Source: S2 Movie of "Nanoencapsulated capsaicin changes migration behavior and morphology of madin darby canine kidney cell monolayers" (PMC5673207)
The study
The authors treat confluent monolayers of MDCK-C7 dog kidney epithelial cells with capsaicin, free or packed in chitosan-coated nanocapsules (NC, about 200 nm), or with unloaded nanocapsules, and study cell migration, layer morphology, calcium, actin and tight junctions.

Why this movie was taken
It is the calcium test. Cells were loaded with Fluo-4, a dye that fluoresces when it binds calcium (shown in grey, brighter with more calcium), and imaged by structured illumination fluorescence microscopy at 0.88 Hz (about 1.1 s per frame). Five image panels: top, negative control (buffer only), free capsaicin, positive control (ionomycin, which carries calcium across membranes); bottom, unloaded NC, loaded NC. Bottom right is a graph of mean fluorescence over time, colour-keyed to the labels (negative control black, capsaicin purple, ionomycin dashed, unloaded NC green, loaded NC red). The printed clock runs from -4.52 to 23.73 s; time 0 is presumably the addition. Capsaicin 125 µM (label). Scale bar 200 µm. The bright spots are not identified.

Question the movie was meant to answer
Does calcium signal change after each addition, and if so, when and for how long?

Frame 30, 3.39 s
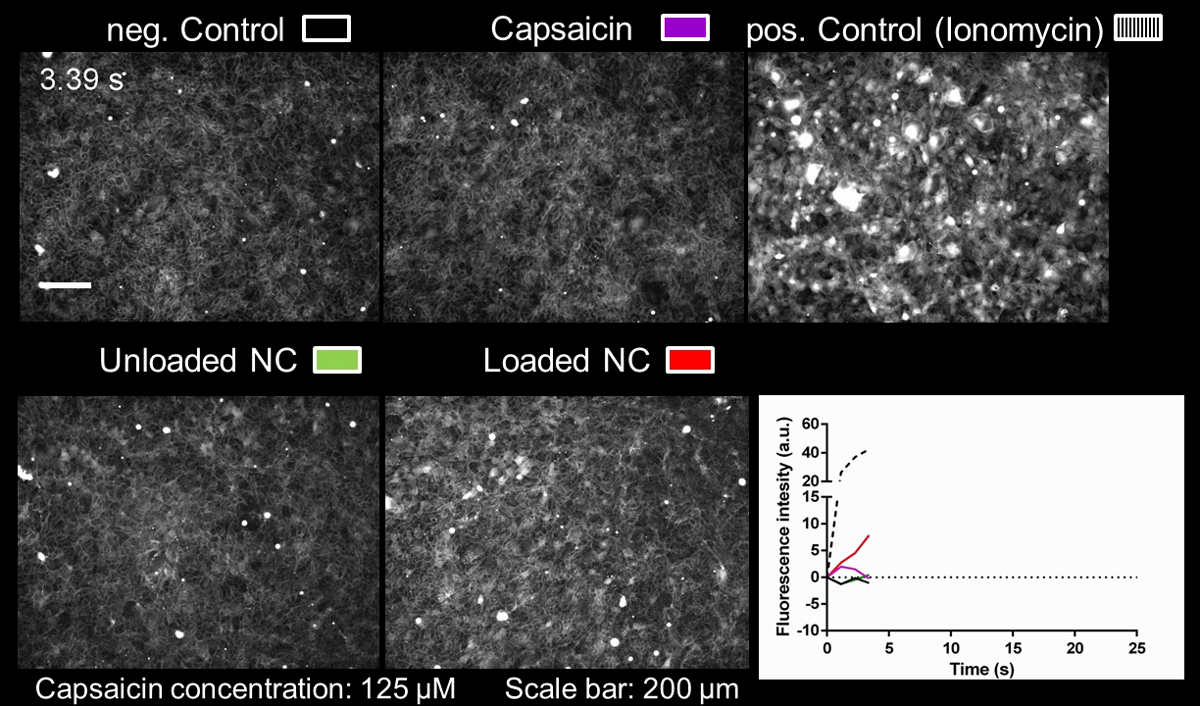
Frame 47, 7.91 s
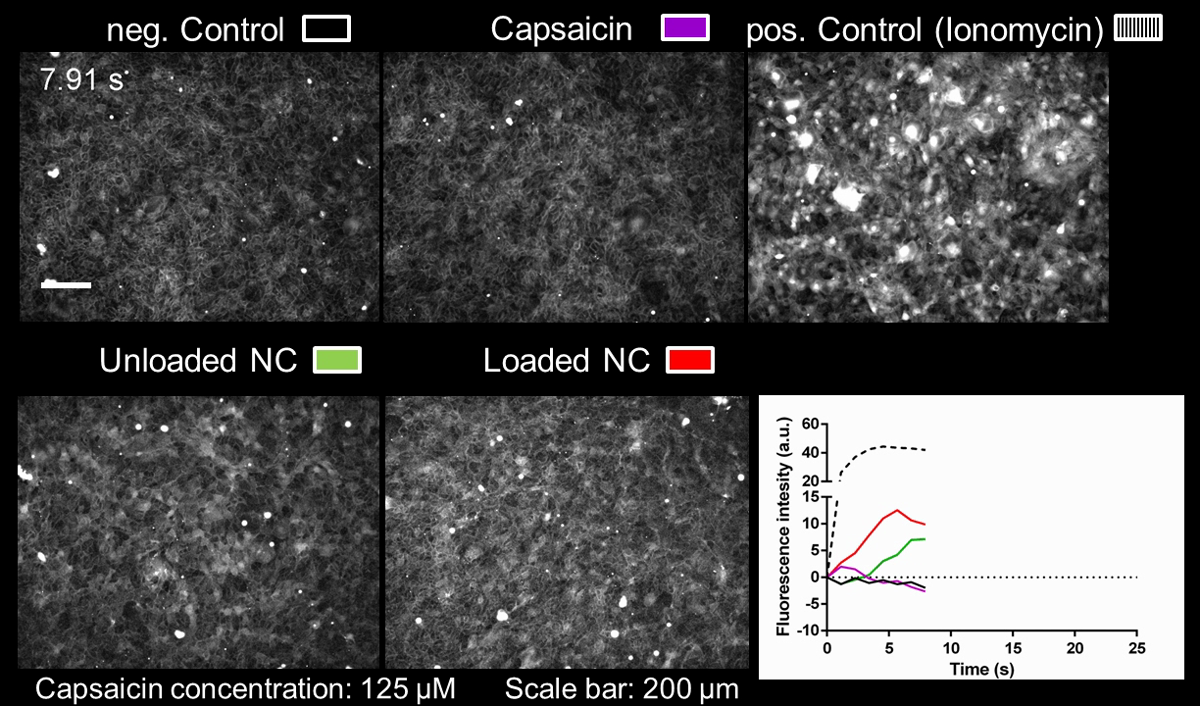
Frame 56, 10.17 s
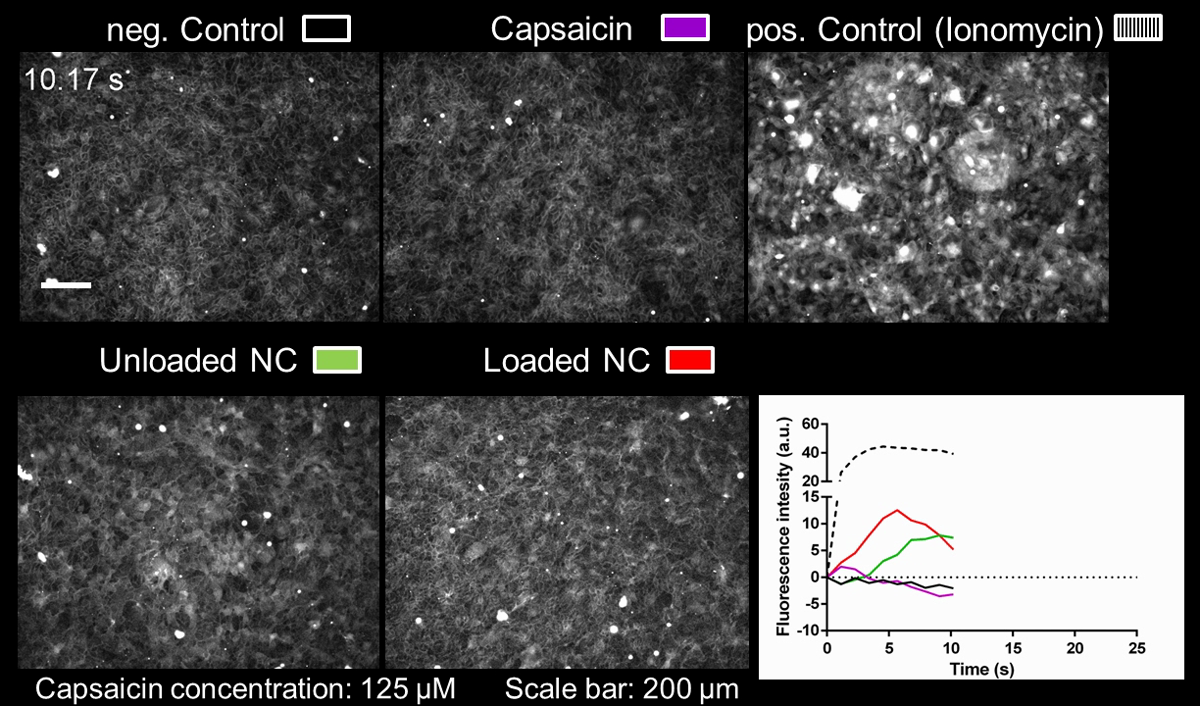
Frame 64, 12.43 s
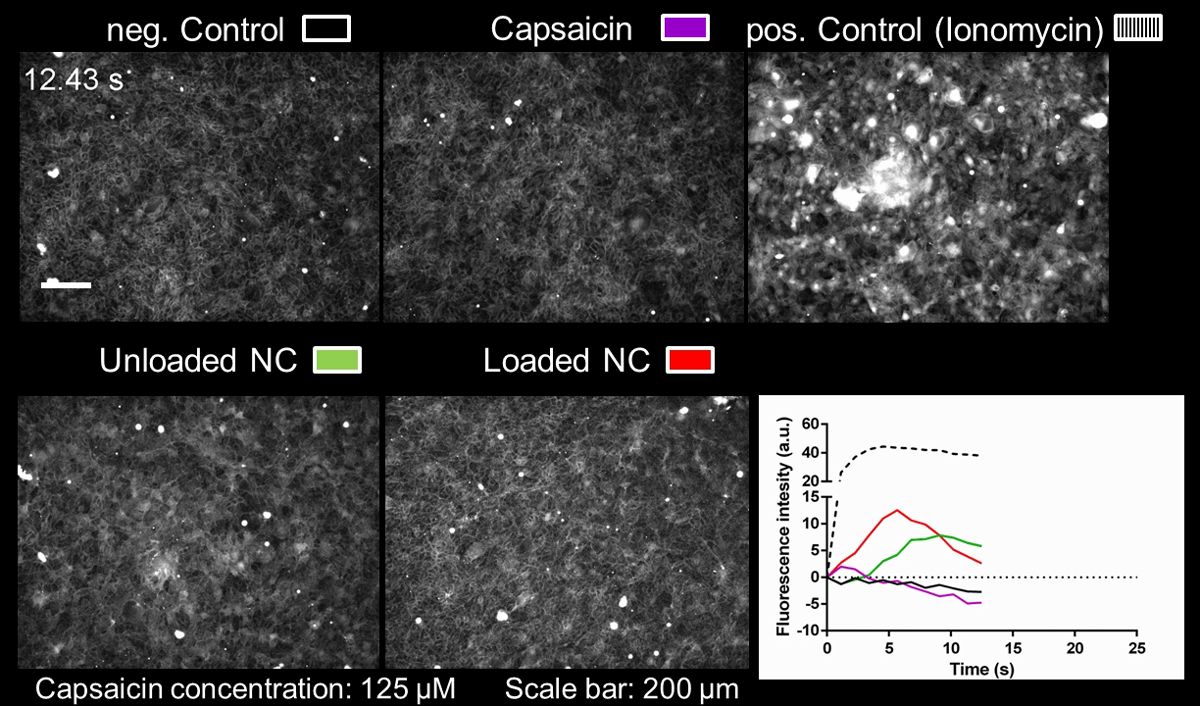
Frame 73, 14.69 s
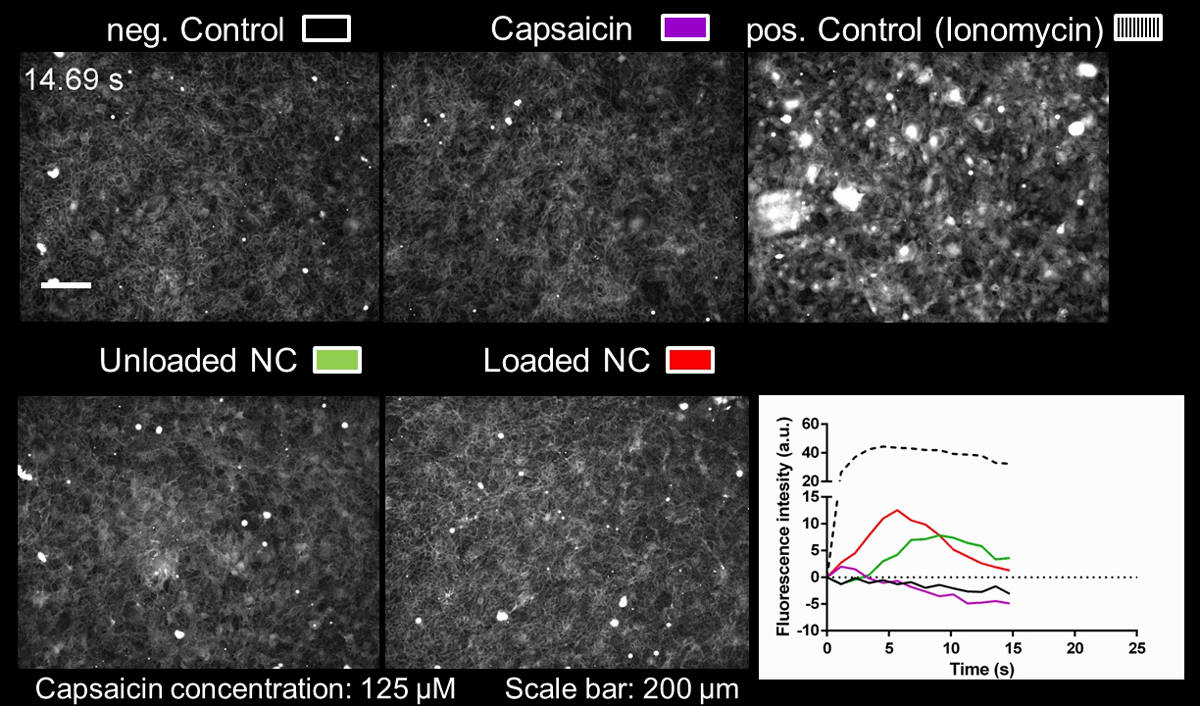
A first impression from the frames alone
The empty chitosan carrier alone triggers a calcium transient in about the same share of the sheet as the loaded capsules. Seen: groups of cells brighten from about 3.4 s under unloaded capsules. The mean peaks near 9 s and returns to the buffer trace by about 20-21 s, with roughly 30% of the sheet involved, as under loaded capsules. Loose material shifts over buffer at about 1 s, so some fluid motion reached that layer too without a response. This makes simple disturbance a weaker explanation, though addition force may differ. Inference: the cationic shell, or something else in the carrier suspension, is enough to start the signal (membrane perturbation, ATP release or channel activation). Any fast calcium effect of the loaded particle may then be largely a carrier effect.

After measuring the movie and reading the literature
Empty drug capsules alone trigger a calcium pulse
In the one filmed well that received drug-free capsules, patches of a kidney cell sheet brightened with calcium for about 15 seconds, while the single buffer and free-drug wells did not; the paper already reports and plots this, and which part of the carrier liquid is responsible was not tested.

The claim rests on one well per condition, and the tests that would name the trigger (matched-force buffer, supernatant, neutral capsules, channel or ATP block) cannot be run on this movie.

What is seen: after empty chitosan capsules were added to a Fluo-4-loaded MDCK-C7 sheet, patches of cells brightened from 3.39 s, peaked near 8-9 s and faded by about 20 s. Some response appeared in 20 of 20 tiles of that well and 20 of 20 under loaded capsules, against 0 of 20 under buffer and 1 of 20 under free capsaicin. Ionomycin gave a large response by the same measure. The layer did not drift.

The reader's 'same share, about 30%' is not upheld. About 47% of the empty-capsule field responded and 30% of the loaded field, in the same order for every setting tried. The loaded figure may be low, and two single wells do not establish a difference.

An artefact sits beside the signal. At 0 s three panels blur and the empty-capsule panel jumps about 11 grey levels. The jump is smooth, with no more cell-scale structure than buffer, and does not correlate with the later patches. It is separate, but forced a post-addition baseline, and a small focus change is not excluded.

What is not tested is the cause. Debris moved in the buffer and capsaicin wells too, so moving liquid alone was not enough there. Against my reading, samples were pipetted by hand, buffer barely disturbed focus, and onset in the empty-capsule well swept down the field, as spreading liquid or shear might produce; the loaded well did not show this row order. Lipids, acid, solvent and osmolarity stay open, and the diluent is not stated. The cationic shell is one guess: in another cell type, 200 nm polystyrene particles raised no calcium, and positive and neutral 20 nm particles acted alike.

The paper already has the finding. Its Results heading is 'Nanoformulations trigger calcium fluxes in the cells'; Fig 4b shows this well and Fig 4c plots it; the Discussion credits the nanoformulation itself, perhaps mechanically through TRPV4, whose PCR band is in S1 File. Earlier work from the group found barrier effects of the empty carrier. Only responding area and onset order are extra. Low interest: a mostly correct reading of a published result.

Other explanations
1) Pipetting/shear through TRPV4 or ATP release, about 0.25. For: 100 ul added by pipette to 200 ul; focus change at 0 s; TRPV4 mRNA by PCR, a weak band; ordered onset in the unloaded well (row rho 0.44, outside a map-shift null of -0.18 to 0.21, 0 of 300 shifts as large). Against: capsaicin addition moved debris and shifted focus with no response; the order is not significant along the rows in the loaded well (rho 0.13, p = 0.25). The authors suggest a mechanical stimulus from the nanoformulation itself, via TRPV4.
2) Osmolarity, pH or residual solvent of the carrier liquid, about 0.2. For: stock made up in pure water from HCl-chitosan and ethanol; diluent in the calcium test not stated; MDCK nucleotide release on hypotonic challenge (PMC3776935, abstract only). Against: if ~10 mM stock was diluted in buffer to 375 uM, water carried over is only about 4% of the added volume (inference).
3) Lipids (lecithin, Miglyol) rather than chitosan, about 0.15; untested.
4) Focus or glow/turbidity: about 0.05 for the patchy transient, likely for much of the smooth step at 0 s. Against for the transient: cell-scale sd 7.6 against 2.0 for the step, maps uncorrelated, delay, reversal, stable pattern.
5) Spontaneous activity, about 0.03: almost none before addition or in buffer.
Rivals 2 and 3 are versions of 'the suspension suffices', so the figures overlap.

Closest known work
Nearest: PMC5673207 (source, opened): same well, same result, plotted and discussed. Left as new: only responding area and onset order, from one well each.
PMC4429556 (opened, passages): same group, MDCK-C7 and capsules; unloaded capsules slightly lower TEER, raise paracellular permeability, near-immediate phase-image response. Differs: no calcium imaging in the passages read.
PMC4606983 (opened): some drug-free particles raise calcium on short exposure in SH-SY5Y cells while buffer superfusion does not. Goes against the shell reading: 200 nm polystyrene particles gave no calcium rise, and positive and neutral 20 nm ones acted alike.
PMC5797179 (opened, passages): capsaicin raises calcium in MDCK II through TRPA1; the C7 well here did not respond to free capsaicin.
PMC3776935 (abstract only): hypotonic nucleotide release in MDCK.
PMC3114812 (abstract only): diesel particles evoke TRPV4 calcium influx in airway epithelium.

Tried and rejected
Pre-addition baseline for area maps: rejected, the smooth step and focus change at 0 s contaminate it. Drift as cause: rejected. Saturated debris as cause: masked, mean trace unchanged. Loaded frame 17 as zero: out of focus. 'Same share': not upheld in six settings. The tile permutation p for onset order ignored spatial correlation; with a map-shift null the unloaded order survives and the loaded row order (p = 0.02 before) does not. S1 movie as replicate: no calcium dye.

